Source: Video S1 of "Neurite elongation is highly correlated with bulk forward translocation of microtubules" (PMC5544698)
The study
The authors film cultured chick sensory neurons and Aplysia bag cell neurons, and use kymographs to measure how microtubules and other neurite contents move, and how this relates to what the growth cone at the neurite tip does.

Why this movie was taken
It is a basic recording of an untreated chick dorsal root ganglion sensory neuron (from day 10-11 embryos) on laminin/poly-ornithine, with three signals followed in the same cell. Top row, left to right, all greyscale: DIC (overall shape of neurite and growth cone); Mito (mitochondria labelled with MitoTracker); MT (microinjected fluorescent tubulin, filtered to show microtubule speckles). The axon enters from the left and the growth cone is towards the right. Below each movie is its kymograph: distance along the neurite is horizontal and time is vertical (apparently running downwards; not stated). The kymographs summarise the whole recording. Frames are 10 s apart, from 00:00 to 16:50 min:s. Scale bar 10 µm.

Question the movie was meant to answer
Do microtubules and mitochondria in the axon and growth cone move relative to the substrate, in which direction and how fast in each region, and how does this relate to the behaviour of the growth cone?

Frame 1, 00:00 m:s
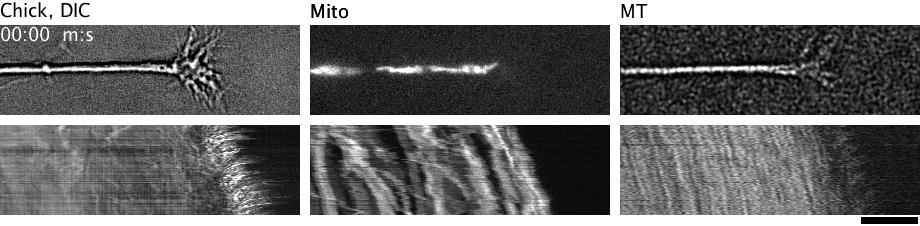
This is the distal axon of a chick sensory neuron, ending in a growth cone, the motile tip that pulls and steers elongation. In growth cones generally, actin assembles at the leading edge and myosin II helps sweep it rearward, while adhesions to laminin turn that contractility into forward traction. Microtubules bundle in the axon and fan out into the central growth cone, serving as tracks for kinesin and dynein. The open question is whether this bundle stays fixed to the substrate, lengthening only by assembly at its tip, or is itself carried forward. Tubulin speckles report displacement of the polymer lattice; mitochondria can report bulk movement when docked, but they also ride motors, so the two need comparing.

At the start, the growth cone is spread, with several filopodia, on a straight, thin axon, consistent with an attached, active tip. The microtubules form a tight bundle that splays and thins inside the growth cone. Mitochondria crowd the distal axon, and the foremost one reaches only into the growth cone's base, leaving the periphery empty.

The kymographs already preview the outcome: assuming time runs downward, many speckle and mitochondrial tracks slant toward the tip as the growth cone advances, suggesting shared forward movement, with some mitochondria crossing the trend, probably by motor transport.

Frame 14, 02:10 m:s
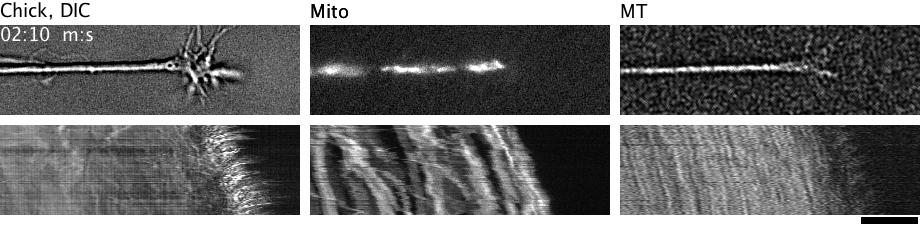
The growth cone is probing forward while the organelles behind it reorganise. Its leading margin repeatedly extends and withdraws, and by 02:10 a thick finger-like protrusion reaches about 3-4 µm beyond the starting edge, probably through actin assembly. The axon neck moves far less, so most of this is protrusion, not yet consolidated advance. The distal axon also bows about 0.3-0.5 µm toward one flank while the shaft farther back stays put, as unequal traction would do.

The foremost mitochondrion goes from stretched to hooked as its tip advances about 1 µm, mostly in the first minute. That is compatible with slow bulk advance, but motor pulling on a flexible organelle could add to it. Behind it, the next mitochondria slip back around 01:00-01:30, opening a gap from the front cluster. Neighbours moving in opposite directions cannot simply be riding one moving framework, so dynein-driven transport or rearrangement is likely here.

Microtubules keep splaying and regrouping in the central growth cone, with some ends now pointing toward the new protrusion. Along the axon, the speckle pattern as a whole has already drifted about 0.6 µm tipward, roughly 15-20 µm/h, so the polymer lattice itself is probably being carried forward.

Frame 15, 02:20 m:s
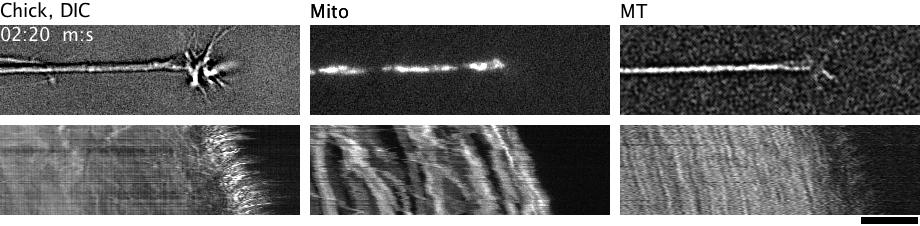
The growth cone's leading edge is still cycling rather than gaining ground. The thick finger that had led the advance is now thinner and reaches roughly 1 µm less far, while filopodia remain spread around the growth cone. Actin retrograde flow outpacing assembly could produce such a withdrawal within 10 s, though a slight focus shift may exaggerate the thinning.

The foremost mitochondrion keeps its position at the growth cone's base and the gap behind it persists, so this brief edge retraction does not visibly drag the organelles back. That fits a fast-moving periphery only loosely coupled to the slower central cytoplasm.

The microtubule bundle persists along the axon, but its distal splay now looks broken, with short pieces lying ahead of the continuous signal. These are more likely microtubules partly out of focus or sparsely labelled than severed polymers. The axonal speckle pattern itself carries over, but at the slow drift seen so far it should move only about 0.05 µm in 10 s, too little for one step to show.

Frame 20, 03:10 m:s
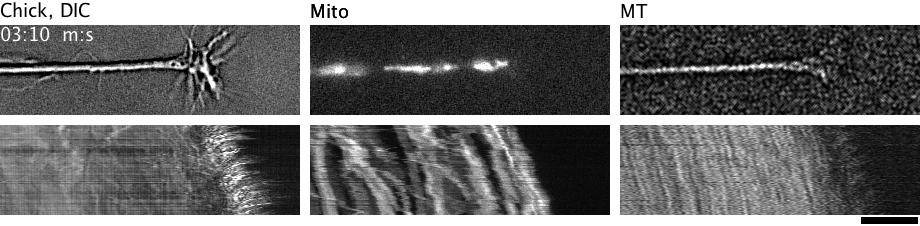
The growth cone is redistributing its protrusion sideways rather than advancing. Its forward finger withdraws, while oblique and lateral processes thicken and lengthen, leaving a broader fan with no net gain at the leading edge. Actin assembly has probably shifted among edge sites as retrograde flow and contractility retract the old one; the axon neck barely moves, so the spreading has not yet become elongation.

The foremost mitochondrion does the opposite of the withdrawn finger, creeping forward by roughly 0.5 µm, mostly in the second half of the interval. That direction fits slow forward transport of the central cytoplasm, but the step is close to measurement error and a motor could produce it. The clusters behind stay nearly in place.

Microtubules keep a forked splay in the central growth cone, then mostly follow one curved branch. Its continuity with the bundle supports the earlier view that the pieces were not severed polymers. The axonal bundle's final dimming and graininess probably reflect focus, since the mitochondria blur too, not microtubule loss.

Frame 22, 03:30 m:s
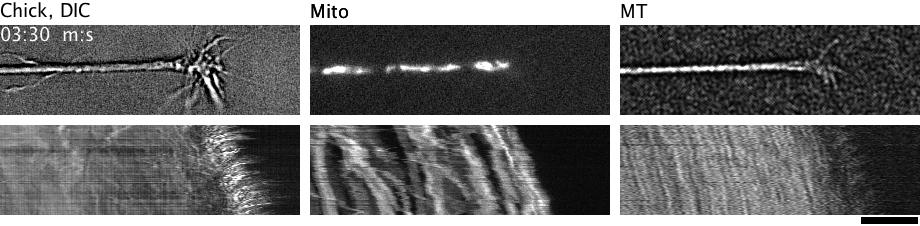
The growth cone keeps probing from several sides, too briefly for elongation to show at its edge. A thin forward filopodium extends by 03:20 and is back by 03:30, while the thick processes on one flank end up longer and more parallel. Local actin assembly probably still wins there, while retrograde flow removes the forward gain. The axon neck stays put.

Microtubules now fan out from the end of the bundle as several fine strands: one lines up with the oblique process, and others point toward the thickened flank. In growth cones generally, dynamic plus ends explore along actin bundles, and captured ones can help stabilise a protrusion. Some strands may have grown or swung in, but sharper focus probably reveals others that were already there. The axonal bundle's return to a bright, continuous line supports the earlier reading that its dimming was not microtubule loss.

The foremost mitochondrion and the gap behind it edge forward together by roughly 0.3 µm, continuing the small advance reported before. The axonal speckles drift the same way, probably by 0.1-0.2 µm here. Both steps are near the limit of measurement, but their shared direction fits slow bulk advance.

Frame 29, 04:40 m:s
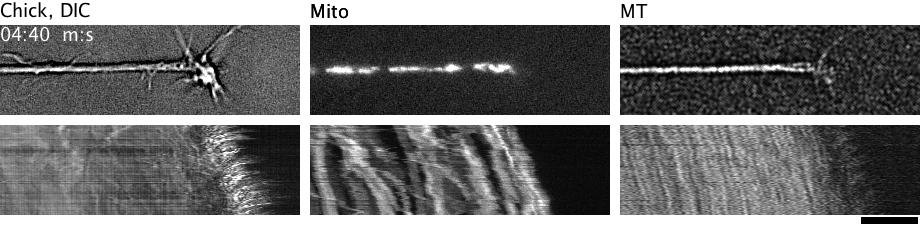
The growth cone extends its flank protrusions and then draws them back, so its edge gains no ground. The paired processes reach furthest around 03:50, then shorten into a compact, high-contrast mass by 04:20-04:30, before one short protrusion returns. Actomyosin contractility outpacing assembly could explain this, probably with weakened adhesion. Meanwhile the opposite oblique filopodium lengthens, so the collapse is local.

Microtubules on the retracting flank gather into a short hook, and by 04:40 a thin strand again lines up with the oblique filopodium. They may be swept back with the protrusion, but shrinkage or defocus fits too. The earlier flank strands did not secure a lasting protrusion.

The axonal lattice keeps moving through the collapse: its speckles drift about 0.3 µm tipward. The front mitochondrial cluster stretches more than that. Its tip creeps forward about 0.7-0.9 µm while its rear slips slightly back, with a small gap opening inside. Uniform bulk flow alone would not do this, so motors or shape changes probably contribute. The bright body behind it hardly moves, while the thinner stretch trailing it pulls away.

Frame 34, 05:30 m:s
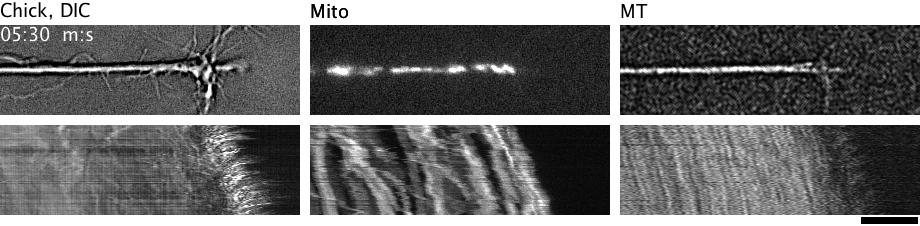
The growth cone has recovered from its local collapse and is rebuilding into a cross-shaped fan. The compact flank mass draws out into a long process that swings until nearly perpendicular to the axon. A new forward protrusion appears by 05:00, then persists and thickens by 05:30, reaching about 4 µm beyond the previous front. Actin assembly is probably winning again at the front, while the sideways process could exert lateral traction. The axon neck scarcely moves, so this is still protrusion rather than elongation.

Microtubules follow both routes: the short hook lengthens into the lateral process, and from 05:10 a strand extends ahead of the bundle to about the base of the forward protrusion. It appears after the protrusion, fitting exploration of newly available space by growth or bending, although changing focus could also reveal it.

The foremost mitochondrion stalls while the bright body behind shifts forward roughly 0.7 µm, narrowing the gap. This unequal movement favours motor transport or shape change over uniform bulk flow.

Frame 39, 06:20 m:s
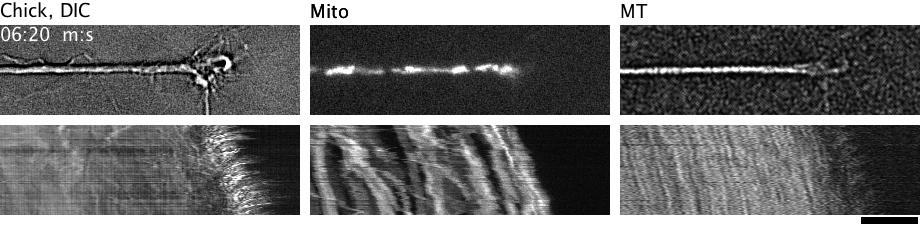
The growth cone extends its forward protrusion and then folds it back while the lateral process stays taut. The protrusion turns oblique and forks by 06:00, then curls by 06:20 into a bright, hooked ridge, its front about 2 µm behind the reach of 05:40, as expected if contraction and retrograde flow outpace assembly. Meanwhile the lateral process thins into a straight, perpendicular thread. The distal axon has swung about half a micrometre toward this flank since 03:30 while the shaft farther back moved much less, which fits an attached process under tension, although its far end leaves view.

Microtubules follow both. The lateral strand is brightest and most continuous at 05:40, then breaks into faint pieces, through shrinkage, withdrawal or defocus. The forward strand bends into the oblique protrusion, reaches farthest at about 06:10, then starts to draw back with the folding edge, suggesting that it is coupled to rearward-moving actin.

The front mitochondria keep their order, edging forward by at most about 0.5 µm. One midway along the visible axon instead runs about 2 µm tipward from 05:50, far faster than the lattice, so probably on a motor.

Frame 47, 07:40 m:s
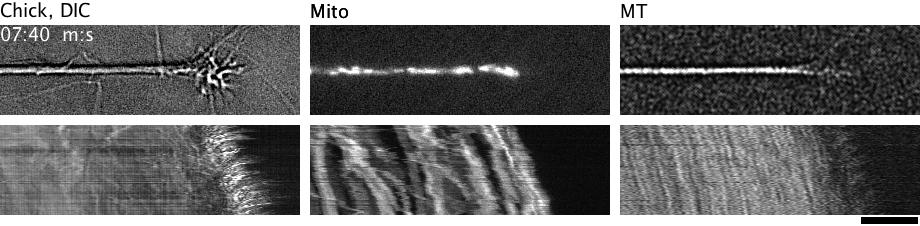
The growth cone dismantles its curled front and then its lateral process, becoming a compact fan of short, branching fingers by 07:10-07:40. The ridge shrinks by 06:50 as edge features sweep back toward the neck at roughly 3 µm/min, consistent with actin retrograde flow, before thin protrusions emerge at several angles. The straight lateral thread dims around 07:00-07:10 but is distinct again at 07:20, then is gone by 07:30, probably by detachment or retraction. The distal axon stays displaced toward that flank to 07:40, so no immediate recoil is visible, though 10-20 s is too short to judge the thread's load. Fine processes along the shaft become more obvious, though focus may contribute.

Microtubules in the forward strand draw back about 1.5 µm by 07:00, at a rate close to the edge features, as if carried by the same flow. The lateral strand becomes faint and is last seen at 07:20-07:30 with its thread.

The foremost mitochondrion holds its position, while the one running midway along the axon moves another 3.4 µm tipward, most of it by 07:00, at about 0.07 µm/s. Fast motor transport is probable. The axonal lattice drifts about 0.4 µm the same way.

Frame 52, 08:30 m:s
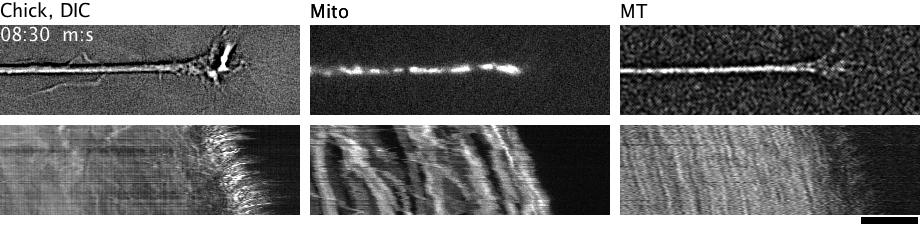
The growth cone is gathering its fan into a few thick processes while the distal axon starts to bend sideways. The short fingers first spread, then from 08:10 to 08:30 condense into a high-contrast ridge lying across the growth cone and biased toward one flank. Edge folding or contraction could produce this, and the leading edge gains no ground. The base flares into a wedge.

The distal axon shifts toward that flank by about 0.2-0.3 µm near the growth cone. DIC, mitochondria and microtubules all show it, and the shaft farther back hardly moves, so this is bending rather than a focus change or rotation of the specimen. It moves away from the side where the straight lateral thread was lost at 07:30, so release of that attachment, with traction from the remaining flank, probably causes it.

Microtubules fork: a strand toward the same flank strengthens beside the forward one, through growth, bending or better focus.

The foremost mitochondrion moves little, while the rear cluster separates and part shifts tipward, favouring local transport or shape change over uniform flow.

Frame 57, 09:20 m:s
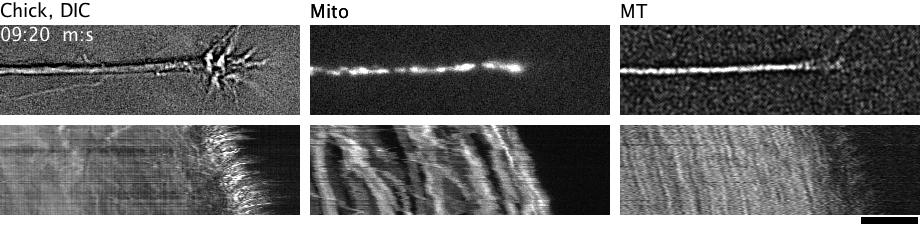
The growth cone releases its folded ridge and spreads into a star of thin fingers, renewing protrusion after contraction. The ridge lasts until about 09:00, shortening, and has broken up by 09:10. Fingers then radiate from a compact centre, the forward one reaching roughly 3-4 µm beyond the 08:30 edge by 09:20. Actin assembly has probably resumed at many edge sites as the fold relaxed or flattened. Behind it, the flared base narrows toward an axon-like shaft, perhaps an early sign of consolidation, although the bright microtubule bundle does not lengthen with it.

Microtubules extend a long oblique strand toward one flank, clearest at 08:50 and visible intermittently afterwards. Rapid growth along a filopodium is possible, but its patchy reappearance fits a strand moving in and out of focus.

The axon's bend increases by about 0.3 µm near the growth cone in all three channels, again with little change farther back, so sustained sideways traction is the likely cause. The foremost mitochondrion advances about 0.4 µm and the axonal speckles about 0.3 µm, so a slow shared advance continues beneath the much larger protrusion.

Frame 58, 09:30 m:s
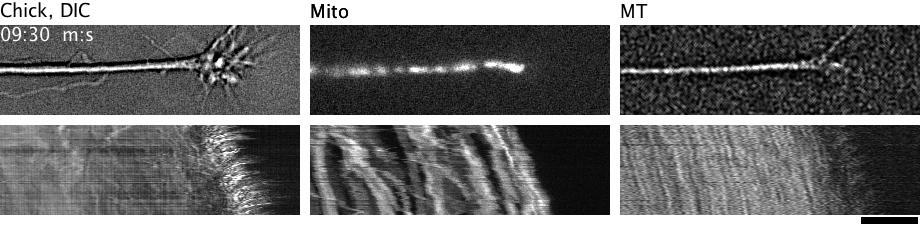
The growth cone keeps a microtubule-filled flank process while its forward finger loses roughly 2-3 µm of visible reach. The oblique strand now runs almost unbroken from the end of the bundle along this process, for about 8 µm. Traces of its outer part were already visible at 09:20, and growing the whole length in 10 s would need nearly 50 µm/min, well above usual plus-end growth rates in growth cones. A focal shift, also suggested by the blurred mitochondria, therefore probably revealed an existing microtubule or small bundle. Its alignment with the process fits guidance along actin, but does not show capture or stabilisation.

The growth cone's base appears flared again, so the narrowing noted at 09:20 was probably at least partly a focus effect rather than early consolidation.

The foremost mitochondrion stays essentially in place. Axonal tubulin speckles change pattern too much to match across this step, so lattice movement remains untested here.

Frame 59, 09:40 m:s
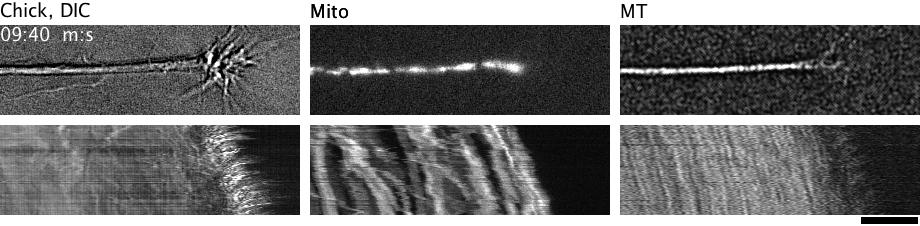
The growth cone is still a star of thin fingers around a compact centre, with no clear elongation in these 10 s. Its fingers look sharper, but its forward reach recovers only about half a micrometre, so much of the loss noted at 09:30 was probably a true withdrawal, with focus adding to it.

The long oblique microtubule strand is almost gone from the flank, leaving only a short, faint splay beyond the bundle. Losing about 8 µm in 10 s would need shrinkage near 50 µm/min, faster than a microtubule usually depolymerises. Mitochondria and the axonal bundle sharpen at the same moment, which strengthens the earlier reading that the strand lies at a different height and has passed out of focus. Its survival cannot be confirmed here.

The foremost mitochondrion holds its position. The axonal bundle turns from beaded to more continuous, so its speckles cannot be matched and this step does not test lattice movement.

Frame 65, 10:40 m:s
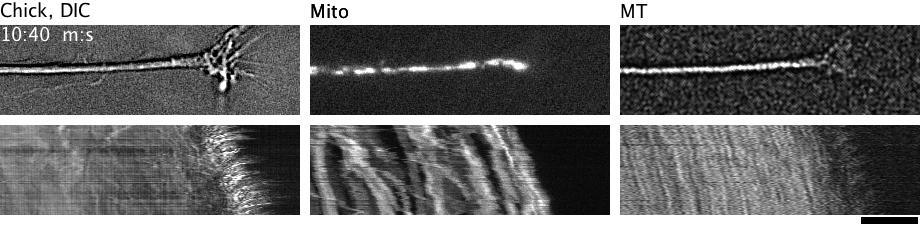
The growth cone is splitting its effort between two flanks, with no net gain at its edge. The star of fingers opens into a fork: the oblique process persists, while from about 10:20 short fingers on the opposite flank gather into a thick, knobbed process reaching about 5 µm sideways by 10:40. Actin assembly probably builds this process, with folding or contraction of neighbouring fingers adding to its bulk. Thin filopodia still point forward.

Microtubules follow this division. The oblique strand returns along nearly the same path at 10:00, fades, then is bright again at 10:30, which supports the view that it survived its disappearance at 09:40 out of focus. A shorter second branch toward the other flank joins it in a clear Y at 10:30. It could have grown or bent there, but does not visibly fill the new process.

The foremost mitochondrion advances about 0.5 µm, and the axonal speckles drift tipward by nearly the same amount, about 25 µm/h over this minute. Mitochondrion and lattice moving together while the edge only redistributes is what bulk forward translocation predicts.

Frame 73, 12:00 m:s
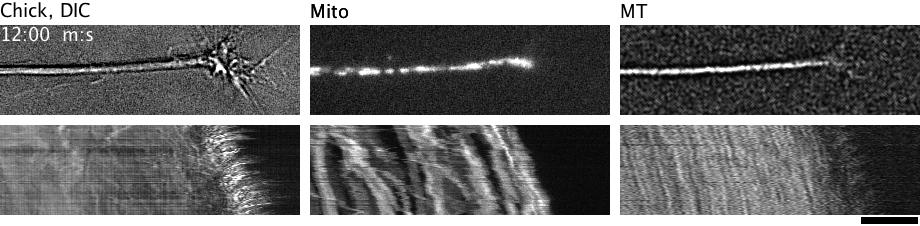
The growth cone takes its flank processes apart and returns to a star of fingers, while the structures behind it edge forward. The knobbed process opens into several fingers by 10:50, then shortens into a compact mass by about 11:30, as the thick oblique process on the other flank also shrinks. Retrograde flow and contractility probably exceed assembly at both. Straight filopodia radiate again by 11:50-12:00, including a long oblique one on the knobbed process's flank.

Microtubules do enter this flank: a strand lines up with an oblique finger at 10:50 and looks curled near its end at 11:10. Rearward actin flow could buckle it, though noise and focus limit that reading. A fainter oblique strand is still there at 12:00, but the process it first entered has gone, so this contact did not secure the protrusion.

The foremost mitochondrion creeps about 1 µm tipward over the 80 s, and the dense end of the microtubule bundle reaches 1-2 µm farther, while the axonal speckles drift about 0.3 µm. Lattice translocation therefore continues but cannot account for the whole advance near the tip, where assembly, bundling or focus probably adds to the bundle and motors to the mitochondrion.

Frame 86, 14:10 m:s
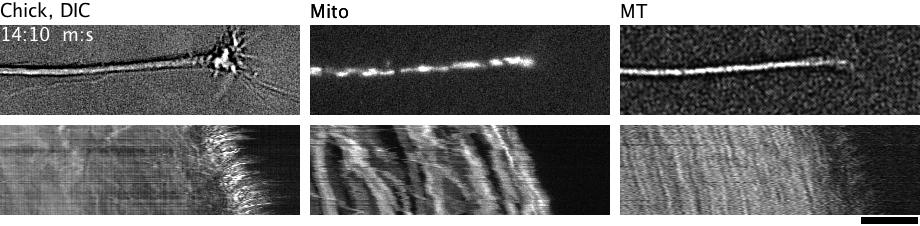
The growth cone contracts into a compact knot while microtubules behind it gather into a longer bundle. Its forward fingers withdraw in steps, until by 13:30 the growth cone is narrow, as expected if actomyosin contraction and retrograde flow outpace assembly. One long oblique filopodium persists from 12:40 to 14:10, thickening or doubling, so it is probably adherent. Short fingers return on the opposite flank by 14:10.

Microtubules form a Y at 12:40, with one arm toward each flank and the lower one roughly along the persistent filopodium. The arms fade in and out, and by 14:10 most of the splay is lost. The dense bundle now ends about 3 µm farther forward, mostly after 13:00. Narrowing of the growth cone probably helps zip splayed microtubules together, an early form of axon consolidation, with assembly or focus contributing.

The foremost mitochondrion advances only about 0.3 µm as a gap opens behind its cluster. Bulk transport therefore cannot easily explain the whole 3 µm, and bundling is the better guess.

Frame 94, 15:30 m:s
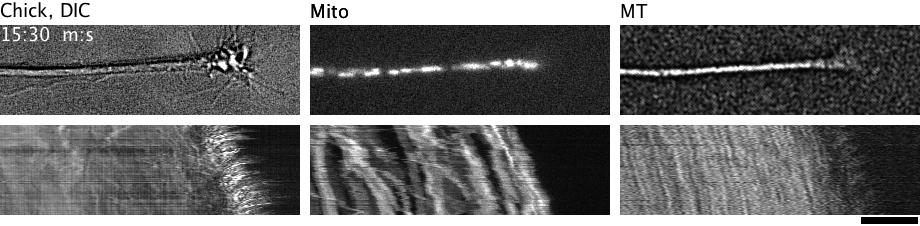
The growth cone gathers onto its long oblique filopodium, then thins that route and rounds up. From 14:40 to 15:00 its body narrows and thickens along this flank. By 15:30 only faint threads of the long filopodium remain and short filopodia radiate from a compact centre, probably through retraction or partial detachment with fresh actin assembly at the edge.

Microtubules briefly follow: a Y-shaped splay at 14:20 gives way to a strand along that flank by 14:50, then a short brush by 15:30. The dense bundle does not visibly lengthen further.

The foremost mitochondrion advances about 0.7 µm, yet its cluster's rear stays put, so the cluster stretches into separate beads. The elongated body behind extends its front end about 1-1.5 µm tipward, closing the gap noted at 14:10. Its neighbour draws in a dim forward extension by about 1 µm while its bright part shifts tipward, so this is shape change rather than simple backward transport.

The distal axon also swings about 0.2-0.3 µm toward the oblique process's flank, while the shaft farther back hardly moves. That could reflect this flank's traction or relaxation of the earlier bend.

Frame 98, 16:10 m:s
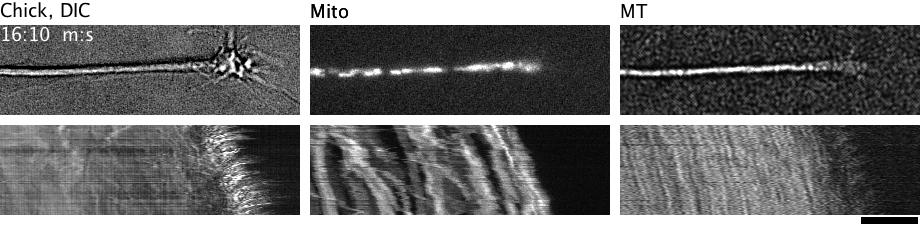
The growth cone leaves its rounded state and re-engages both flanks, with no clear gain at its leading edge. A thick process appears almost perpendicular to the axon at 15:50 and persists, its far end out of view, while several near-parallel filopodia lengthen along the opposite, oblique route, where faint threads had remained. Renewed actin assembly probably drives both.

The distal axon swings another 0.1-0.3 µm toward the oblique filopodia in all three channels, and somewhat more at the neck, while the shaft farther back hardly moves. That fits pulling by this flank outweighing the perpendicular process, though relaxation of the earlier bend remains possible.

Microtubules respread into a diffuse fan reaching perhaps 1-2 µm farther, through growth, unbundling or focus, but the dense bundle ends at about the same place. The foremost mitochondrion advances at most about 0.5 µm and axonal speckle drift over these 40 s is only about 0.1 µm, so the protrusions have not visibly drawn the central cytoplasm forward.

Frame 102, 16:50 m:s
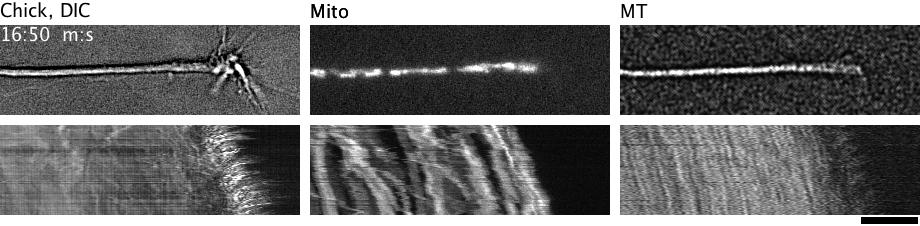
The growth cone commits to one flank again, drawing its star of fingers onto the oblique route. By 16:30 the filopodia there merge into a thick ridge, which then swings steeper across the axis, while the perpendicular process on the other side thins. Local actin assembly plus folding under contraction could produce this.

Microtubules follow: the diffuse fan gives way by 16:30 to a continuous hook bending into this process. Its end then draws back about 1 µm by 16:50. That is near the speed at which edge features travel rearward in this growth cone, so retrograde flow sweeping the free end is a good guess, though shrinkage or defocus could explain it.

The foremost mitochondrion stays put, and the lattice barely moves in these 40 s. Over the whole recording, however, that mitochondrion has moved about 7 µm tipward, roughly 25 µm/h, and the axonal speckles about 4 µm, roughly 15 µm/h, which fixed microtubules would not do. A slow advance therefore underlies the cycling edge: bulk forward translocation of the axonal framework, with some mitochondria crossing it, probably on motors, and extra microtubule assembly or bundling likely near the tip.

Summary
This axon elongates slowly beneath a restless growth cone. Probably actin assembly, retrograde flow and myosin contraction make the edge extend and collapse within minutes: a forward finger by 02:10, local collapse at 04:20-04:30, a new front by 05:40 that curls back by 06:20, a folded ridge at 08:30, a star at 12:00, a compact knot at 13:30, and an oblique fan at the end. Microtubules splay into several of these processes, but those that entered flank processes around 04:00, 05:40 and 11:00 did not prevent withdrawal.

Behind this, the central structures creep forward. Comparing 00:00 with 16:50, the neck, the dense bundle end and the foremost mitochondrion are each roughly 6-7 µm farther on, so the edge cycles around a slowly advancing mean. Axonal microtubule speckles drift tipward with them, mitochondria mix this shared drift with stretching, reversals and faster runs, and microtubules pack into a longer bundle as the growth cone narrows. The distal axon also bends from side to side by up to about 1 µm.

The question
Largely answered for this neuron. Axonal microtubules move tipward, about 4.2 µm in all or 15 µm/h, with similar totals along the visible shaft (4.0-4.4 µm). The pace is uneven: about 20 µm/h in the first four minutes, nearly paused around 05:00, and about 10 µm/h late. The foremost mitochondrion advances about 7 µm (25 µm/h), like the growth cone neck. In the growth cone periphery the direction reverses: edge features travel rearward at roughly 2-3 µm/min throughout, and microtubules there show a rearward bias, clearest when a forward strand draws back with the folding edge at 06:10-07:00. Forward translocation thus matches about 60% of the advance; assembly or bundling near the tip probably supplies the rest. Some mitochondria instead run on motors: one covers about 5 µm at 05:50-07:10, near the 0.1 µm/s lower end of kinesin and dynein transport and far above the 1-50 µm/h of axon stretching (PMC3823856). No fixed mark on the substrate is visible, so stage drift is not independently excluded, though it could not produce opposite movements. One neuron shows association, not whether translocation causes advance.

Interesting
1. Front mitochondria stretch, a mid-axon one runs forward (05:50-07:10), and neighbours move oppositely (01:00-01:30) while the overall trend is forward. Motors probably add to bulk drift; fairly sure. Subtract local tubulin velocity from mitochondrial velocity, then inhibit kinesin or dynein, checking whether the drift itself changes.

2. The distal axon bends toward the straight lateral thread while it is attached, then swings about 0.7 µm the other way between 07:40 and 10:40, after the thread is lost at 07:30, and returns after 15:00. The shaft farther back moves much less, so this is bending, not specimen rotation. In rat sensory growth cones traction is strongest at the sides and fluctuates within minutes (PMC4624864), so single processes may carry a real share of the load. Moderate confidence; the swing is slow, and new traction on the other flank could cause it alone. Track substrate beads by traction microscopy and cut individual processes with a laser.

3. The dense bundle lengthens about 3 µm as the growth cone narrows (12:40-14:10), while the front mitochondrion and the axonal lattice each move only about 0.3 µm. Contraction may zip splayed microtubules together, a consolidation step separate from translocation. Low to moderate confidence; focus or assembly could contribute. Image z-stacks with EB3 and tubulin speckles, with and without myosin II inhibition.

